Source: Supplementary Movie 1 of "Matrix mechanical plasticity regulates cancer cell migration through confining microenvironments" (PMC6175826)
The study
The authors embed human MDA-MB-231 breast cancer cells in 3D hydrogels, interpenetrating networks (IPNs) of alginate and reconstituted basement membrane. The gels have nanometre-scale pores and similar stiffness but differ in mechanical plasticity, meaning how much deformation stays after a force is removed. They test whether plasticity affects cell shape and behaviour.

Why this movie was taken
It is an example from the high-plasticity (HP) gel with vehicle alone (no protease inhibitor), in medium with EGF. Cells express RFP-LifeAct, which labels actin. Each frame is a 3D reconstruction of a confocal stack spanning 40 µm. Left panel: actin signal alone (white). Right panel: actin (red) merged with bright field (grey). White lines are drawn over both panels; they are probably software tracks of cell centroids, though the legend does not say so. Frames are 10 min apart; the printed clock runs from 0:00 to 14:40 h. Scale bar 10 µm.

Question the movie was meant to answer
What do the shape, actin and position of a cell do over time in this high-plasticity matrix?

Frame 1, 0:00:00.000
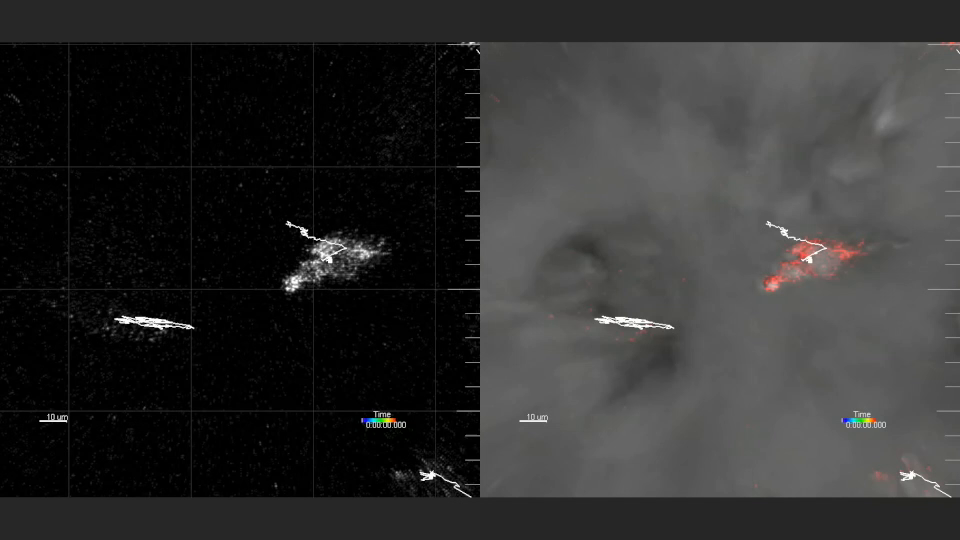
A breast cancer cell is confined in a gel whose nanometre-scale pores are far smaller than its body, so to move it must make its own opening. Mammalian cells have no enzyme that cuts alginate; proteases could at best act on the basement-membrane component. The alternative is force. Actin polymerisation pushes protrusions outward, and actomyosin pulls through integrins that can bind basement-membrane ligands such as laminin. In a highly plastic gel, weak crosslinks should yield and stay deformed, so repeated pushing and pulling could leave a lasting channel; in an elastic gel the matrix would spring back. The movie tests whether cells here change shape and travel, with proteases left uninhibited, so it cannot by itself exclude digestion.

At time zero the central cell is already elongated and polarised, about 40 µm long. LifeAct, reporting F-actin, is concentrated at one narrow tip and spreads more diffusely through the broader body and opposite end. The dense tip could be a pushing protrusion or a contracted rear; one frame cannot say which way the cell is heading. A neighbour carries only faint actin signal, and another lies at the field's edge. The tracks are already drawn full length, so they probably show later paths rather than past movement.

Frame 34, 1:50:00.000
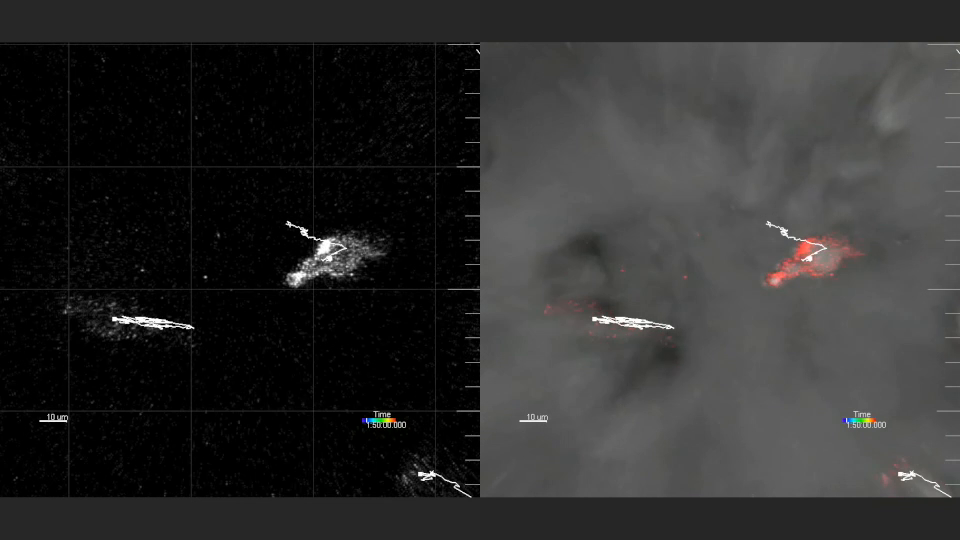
The central cell reorganises its actin without travelling: it keeps its elongated outline in nearly the same place for almost two hours. Its narrow tip gathers F-actin into a compact, rounded knob that is densest at 0:40–0:50, yet does not advance and ends slightly drawn in and less compact. A second LifeAct-rich patch builds on one flank of the broad body from about 20–30 minutes, is densest at 1:00 and remains to the end, spreading along that flank at 1:30. Meanwhile the opposite, diffuse end shortens by about 6 µm by 1:30–1:40, with a dense focus in it at 1:40, and partly re-extends ten minutes later. Such changes suggest protrusion and actomyosin contraction working against a matrix that has not yet opened enough for the body to pass. LifeAct cannot separate new polymerisation from bundling or contraction, so the tip could still be front or rear.

The fainter neighbour's actin signal becomes visible along its long axis, most clearly in the last hour. Its summed LifeAct signal also rises steadily, by about half, so the cell may be coming into the imaged depth as much as elongating.

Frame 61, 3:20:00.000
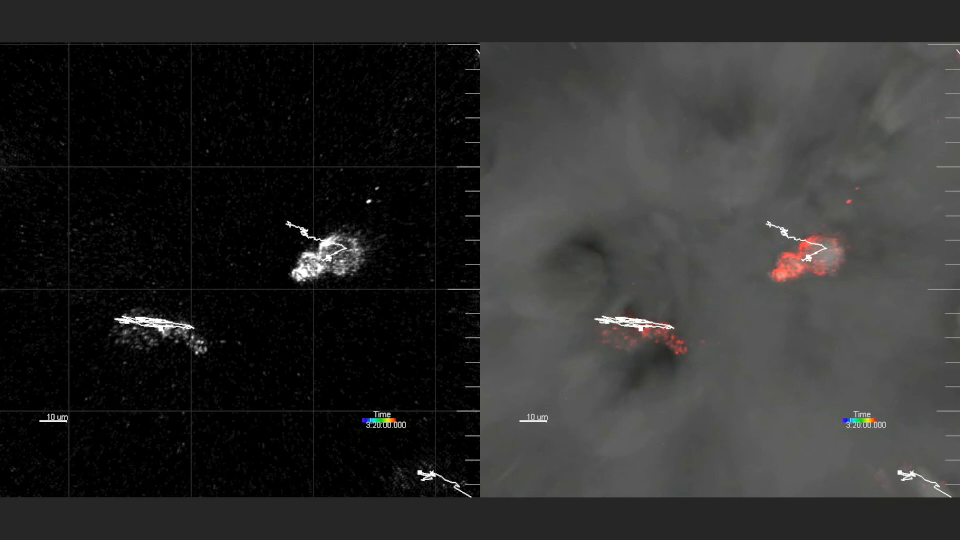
The central cell probes the gel and then contracts, still without net travel. Its narrow tip lengthens by 2:20 into a flared, bent end with more diffuse LifeAct, then draws back into a dense knob within 10 minutes. This shows that the tip can protrude, weakening the idea that it is only a contracted rear. F-actin fills the narrow arm by 2:50, and by 3:20 the arm is a short, thick lobe against a rounder body, with the cell shortened from about 40 to 30 µm. Actomyosin contraction probably drives this shortening. Repeated push and pull could be widening a space in the plastic gel, but the matrix's deformation is not measured here.

The neighbour loses its far extension between 2:00 and 2:20 and gathers into a compact body, probably by rear retraction. By 3:20 it sends a narrow, actin-rich protrusion from its opposite end, supporting genuine shape change rather than just drift into the imaged depth.

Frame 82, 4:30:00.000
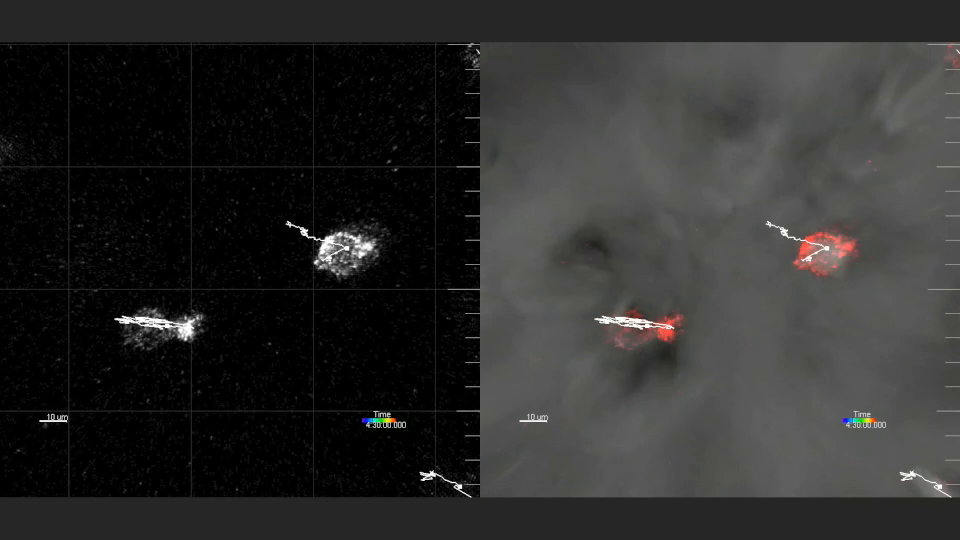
The central cell gives up its narrow arm. By 3:40–3:50 the arm is a compact F-actin knob on a thin neck; it is still dense at 4:10, has lost its knob by 4:20 and has merged into the body by 4:30. Actomyosin contraction and loss of adhesion at the tip probably drive this withdrawal. A dense LifeAct patch appears at the opposite end around 4:00, but no protrusion has yet grown out there, so the cell has lost one pole without clearly choosing a new front. The cell ends rounder, 25–30 µm long, with F-actin prominent around its edge. Its centroid shifts about 7 µm away from the lost arm, but mostly because the arm collapsed; the body has hardly travelled.

The neighbour withdraws its protrusion into a dense focus by 3:50, loses that by 4:00, then extends a flared, actin-rich one from the same end by 4:20. By 4:30 F-actin concentrates at its base. Reuse of this end could mean the gel there stays yielded, or simply that the cell's polarity persists.

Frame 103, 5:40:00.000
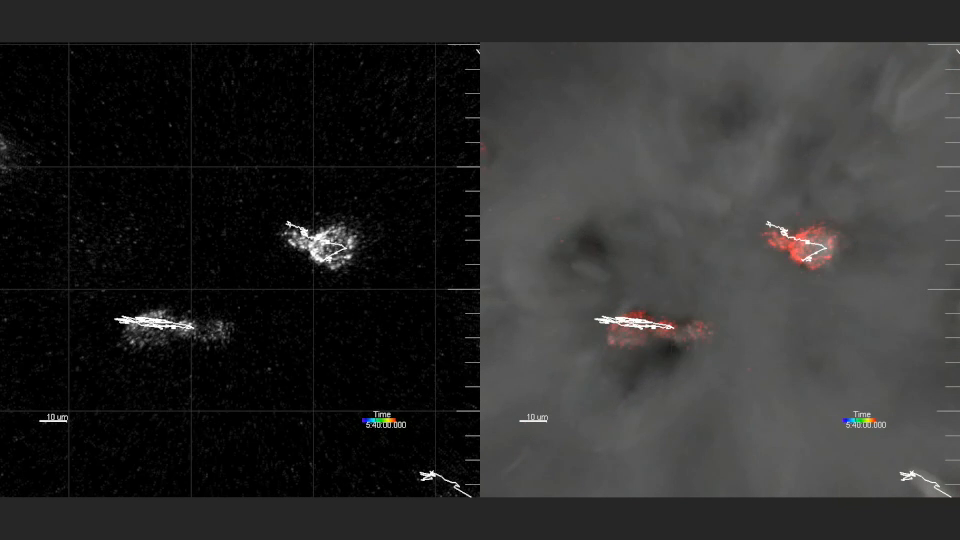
The central cell repolarises by rounding up and building a new protrusion. By 4:50 it is nearly spherical with an F-actin-rich cortex, having lost the bulge opposite its old arm. F-actin then concentrates on another side at 5:00, and a narrow protrusion emerges there by 5:10, reaching roughly 10 µm and broadening by 5:40. The new protrusion points only about 40° away from the lost arm, and the opposite end did not become the front, so the cell has turned rather than reversed. Local actin polymerisation probably drives the protrusion, perhaps with myosin-driven pressure. The body edges only a few micrometres toward it, so this is path-opening with at most the start of translocation.

The neighbour keeps its body in place but extends its protrusion along the same axis, its tip ending about 10 µm farther out. F-actin at the protrusion's base fades by 4:50 and is dense again at 5:10, consistent with repeated contraction or polymerisation at the neck. Progressive lengthening there fits gel that stays yielded, though persistent polarity remains possible.

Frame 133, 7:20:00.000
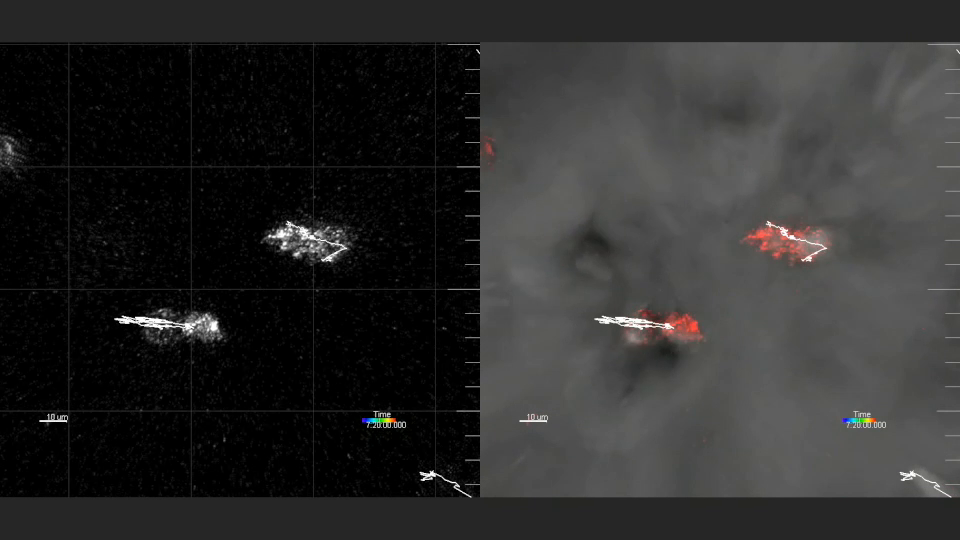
The central cell begins to move its body behind its new protrusion. The protrusion's tip advances about 6 µm, and it widens until, by about 6:30, the neck has gone and the cell is a spindle a little over 30 µm long. F-actin becomes densest in the leading half and more diffuse behind. The cell's centre shifts about 5 µm forward while the rear withdraws only 2–3 µm, so this is early translocation: the front anchors and widens the space, probably by polymerisation and adhesion, before the rear releases.

The neighbour shifts F-actin from its body into its protrusion. The protrusion thickens by 6:30, gathers dense F-actin at its neck and tip about ten minutes later, partly disperses, then compacts at 7:20. Its rear ends about 7 µm forward and its tip a few micrometres back, shortening the cell. Contraction could be drawing the body through the narrow waist, which stays nearly fixed, as a gel constriction would. But bright field still shows much of the body behind the waist, so passage is incomplete.

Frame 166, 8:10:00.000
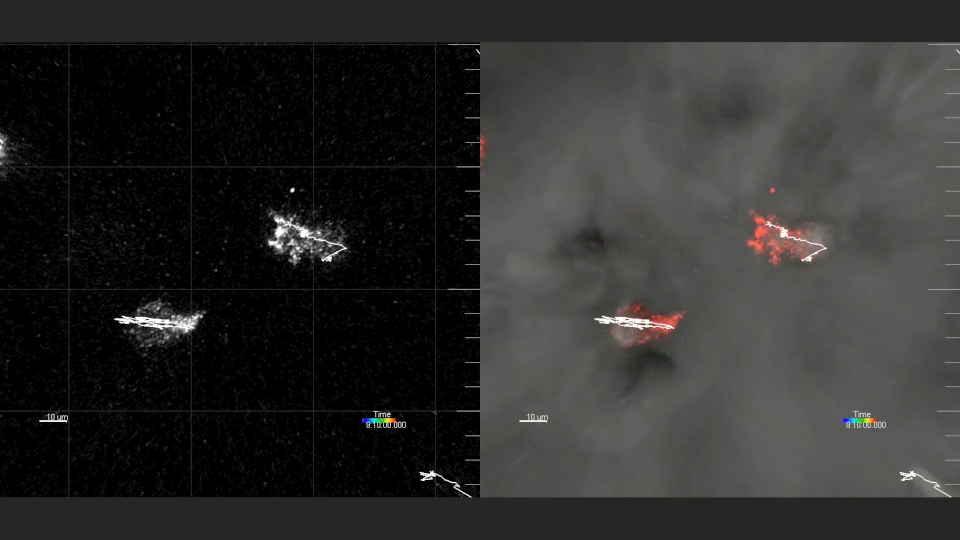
The neighbour abandons its deep protrusion and then cycles rapidly at the same side. The protrusion condenses to a dense tip at 7:30–7:40, draws back about 12 µm to a short point by 7:50 and is gone by 8:00, when the cell is round and leans briefly toward its opposite end. Within ten minutes it protrudes again along the old axis. This protrusion is dense at 8:20, narrow at 8:30, largely recovered at 8:40, flared at 8:50 and dense and thick at 9:00, ending as a point at 9:10, about 7 µm short of its reach at 7:20. The body settles backward, so the compaction at 7:20 did not pull it through; actomyosin probably drew the protrusion back after its tip lost anchorage. Rapid re-extension along one axis fits a yielded track, but persistent polarity would look similar.

The central cell stalls after its early translocation. Its pointed front blunts at 7:30–7:40, gathers F-actin into a dense leading patch by 8:00, then from about 8:10 widens into several actin-rich lobes. The rear stays dim in LifeAct and moves up only 2–3 µm. The front has probably split into competing protrusions, pushing the gel over a broader face; with so little rear release, the body makes little net progress.

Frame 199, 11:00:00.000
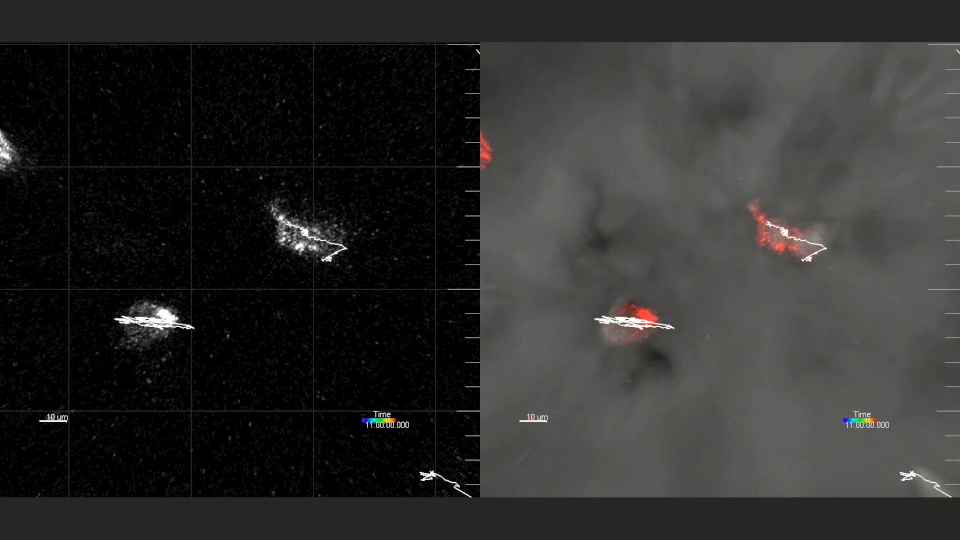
The neighbour abandons its protrusion and returns to cycles of local actin assembly without translocation. The protrusion first bends into a thin arm with F-actin at its tip at 9:20, then withdraws completely by 9:30, leaving a rounded body that ends about 9 µm short of its reach at 9:10. F-actin gathers on the same side by 10:00, disperses, pushes out as a short, dense knob at 10:40 and draws back within ten minutes, then gathers there again at 11:00. Polymerisation, possibly helped by myosin-driven pressure, probably rebuilds the knob, and contraction probably recovers it. Reuse of this side shows lasting polarity over this period, but the failure to re-extend weakens the idea that an open track suffices for entry; grip and sustained pushing may be limiting.

The central cell comes to favour one corner of its front without settling on it. A narrow protrusion persists there and ends as a tapering tip with dimmer LifeAct, while a second actin-rich lobe on the same face repeatedly recedes and re-forms, still clear at 10:30–10:50. The corner tip gains little ground and the rear stays put, so partial front selection has not restarted body movement.

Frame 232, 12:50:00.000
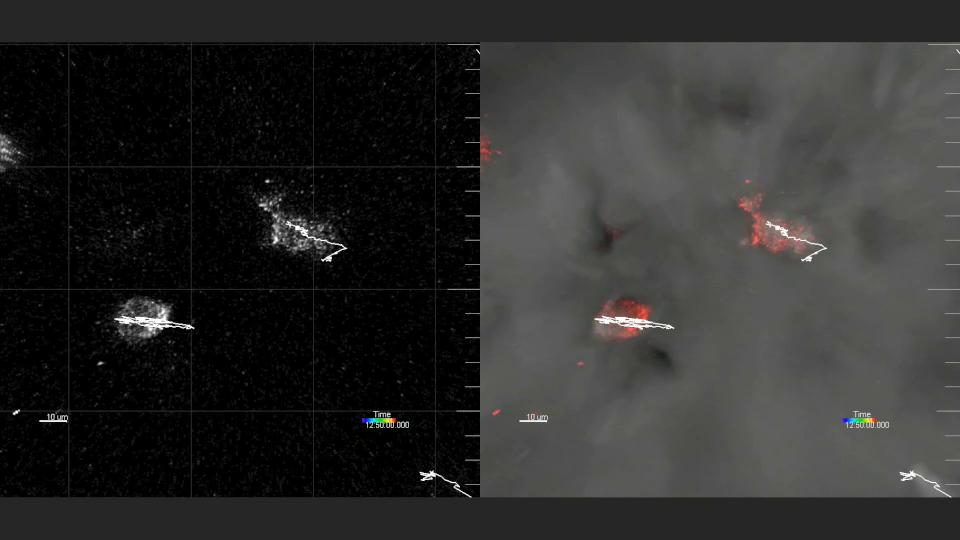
The neighbour now reverses its polarity instead of only reusing its old side. Its F-actin focus disperses by 11:10, and by 11:30 its old front has withdrawn about 8 µm while the opposite end has pushed out about 13 µm, with LifeAct densest at that new end. The new end then shortens; F-actin regathers on the original side at 12:10, disperses again at 12:20–12:30, and returns from 12:40, leaving the cell rounded, a little over 20 µm across, with an actin-rich cortex. Polymerisation and actomyosin contraction are probably alternating between two poles of one axis. Switching ends weakens the idea of lasting one-sided polarity. A yielded cavity could guide both directions, but with neither protrusion holding, the cell shuttles rather than migrates.

The central cell keeps its corner protrusion, which shortens and re-forms, then ends about 5 µm farther out with a flared tip on a narrow neck. A second actin-rich lobe repeatedly appears along the front, so the two sites still compete. The rear moves up only about 3 µm, suggesting that adhesion or the narrow opening limits translocation.

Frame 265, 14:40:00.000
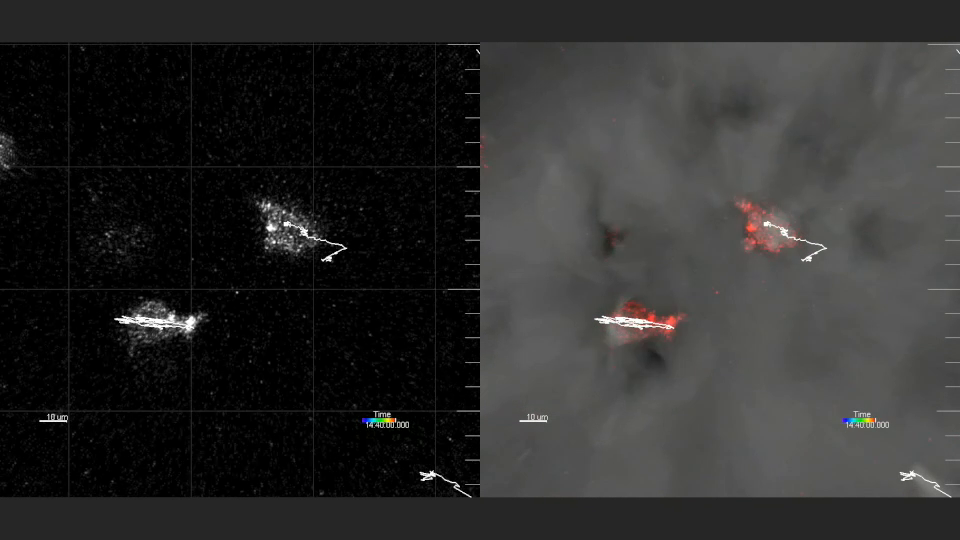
The neighbour repeats its push-and-recover cycle without moving its body. F-actin is concentrated on the original side at 13:00, dims at 13:10, peaks again at 13:20 and has dispersed by 13:40. A short knob appears at 14:00, has drawn back by 14:10–14:20, and a necked protrusion with a dense tip reaches roughly 12 µm by 14:40. These bursts, 20 to 40 minutes apart, suggest polymerisation alternating with contraction, but are too few to show a regular period. The back-and-forth line of its track supports shuttling, and the repeated return to this side partly restores the case for a directional bias.

The central cell inches forward. An F-actin focus at the base of its corner protrusion peaks at 13:20 and returns at 13:50; by 14:40 the neck is broader and the front face wider. The dim rear moves up about 4 µm by 13:20 and ends roughly 6 µm forward, while the leading tip holds its ground, so the cell becomes more compact. Partial rear release, probably with contraction, seems to have brought the body up behind the widened front.

Together these cells show that shape and actin can be highly dynamic here, yet translocation stays slow and intermittent; the gel's role remains inferred.

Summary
The cells probe a nanoporous gel by repeatedly building and recovering actin-rich protrusions; only occasionally does the body follow. The central cell began elongated (about 40 µm), shortened its arm by 3:20, absorbed it by 4:30 and was nearly spherical at 4:50. It then repolarised, protruding from another side at 5:10, about 40° from the lost arm, and became a spindle by about 6:30. Its front began to split into competing lobes around 8:10 and was still multilobed at 9:10; a corner protrusion was prominent by 11:00, though a second site kept re-forming. The rear crept up a few micrometres at a time, most clearly after about 12:50. By 14:40 the cell had left nearly all of its starting footprint, a net shift of roughly 20 µm, or about 1.4 µm per hour: slow but real translocation. The neighbour extended deeply by 7:00, withdrew completely by 8:00, cycled at the same side, was rounded again by 9:30, shifted toward its opposite end near 11:30 and re-extended by 14:40. Polymerisation probably drives protrusion and actomyosin contraction recovery, with a yielding gel perhaps permitting both; neither force nor gel deformation was measured.

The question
The movie answers clearly for shape and actin, and partly for position. Shape changes repeatedly: elongated at 0:00, compact at 3:20, spindle-like at 7:20, and with a corner protrusion at 11:00 and 14:40. F-actin gathers at protrusion tips, necks and the leading half, then disperses or shifts. The central cell moves away from its start, as comparison of 0:00 with 14:40 shows; the first leg of its track is arm collapse, but the later leg includes true rear advance. The neighbour shuttles along one axis over nearly 30 µm of track, with little lasting body movement; its early brightening may partly be entry into the imaged depth. This movie alone cannot show that plasticity or protease-independent force caused the movement. Companion movies from the study bear on both: tracked cells in low-plasticity gel mostly leave shorter tracks than those in high-plasticity gel, and a cell in high-plasticity gel with the protease inhibitor GM6001 still travels about 50 µm. Alginate gels are not degraded by cell-secreted proteases (PMC11632650).

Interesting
First, the neighbour protrudes through a neck at the same place, within about 2 µm, at 7:20 and 14:40, despite reversing between. This could be a retained gel opening or persistent polarity; confidence is moderate to high for reuse, low for cause. Beads in the gel, followed after the cell is lysed, would show whether an opening remains.

Second, the neighbour's F-actin focus on one side repeatedly rises and falls, with late peaks 20–50 minutes apart (12:10, 13:00, 13:20, 14:00, 14:40). It may reflect cycles of Rho-driven contraction and polymerisation. Confidence is high that it recurs, but there is no evidence of a regular period at 10-minute sampling. Faster imaging with myosin and RhoA reporters, plus ROCK or Arp2/3 inhibition, would test this.

Third, the central cell rounds up before choosing a new side, then advances its front hours before its rear clearly follows. Rounding could reset polarity, and rear adhesion could limit speed. Confidence is high in the sequence, low in the mechanism. Imaging adhesions and myosin while optogenetically activating rear RhoA would test rear release.

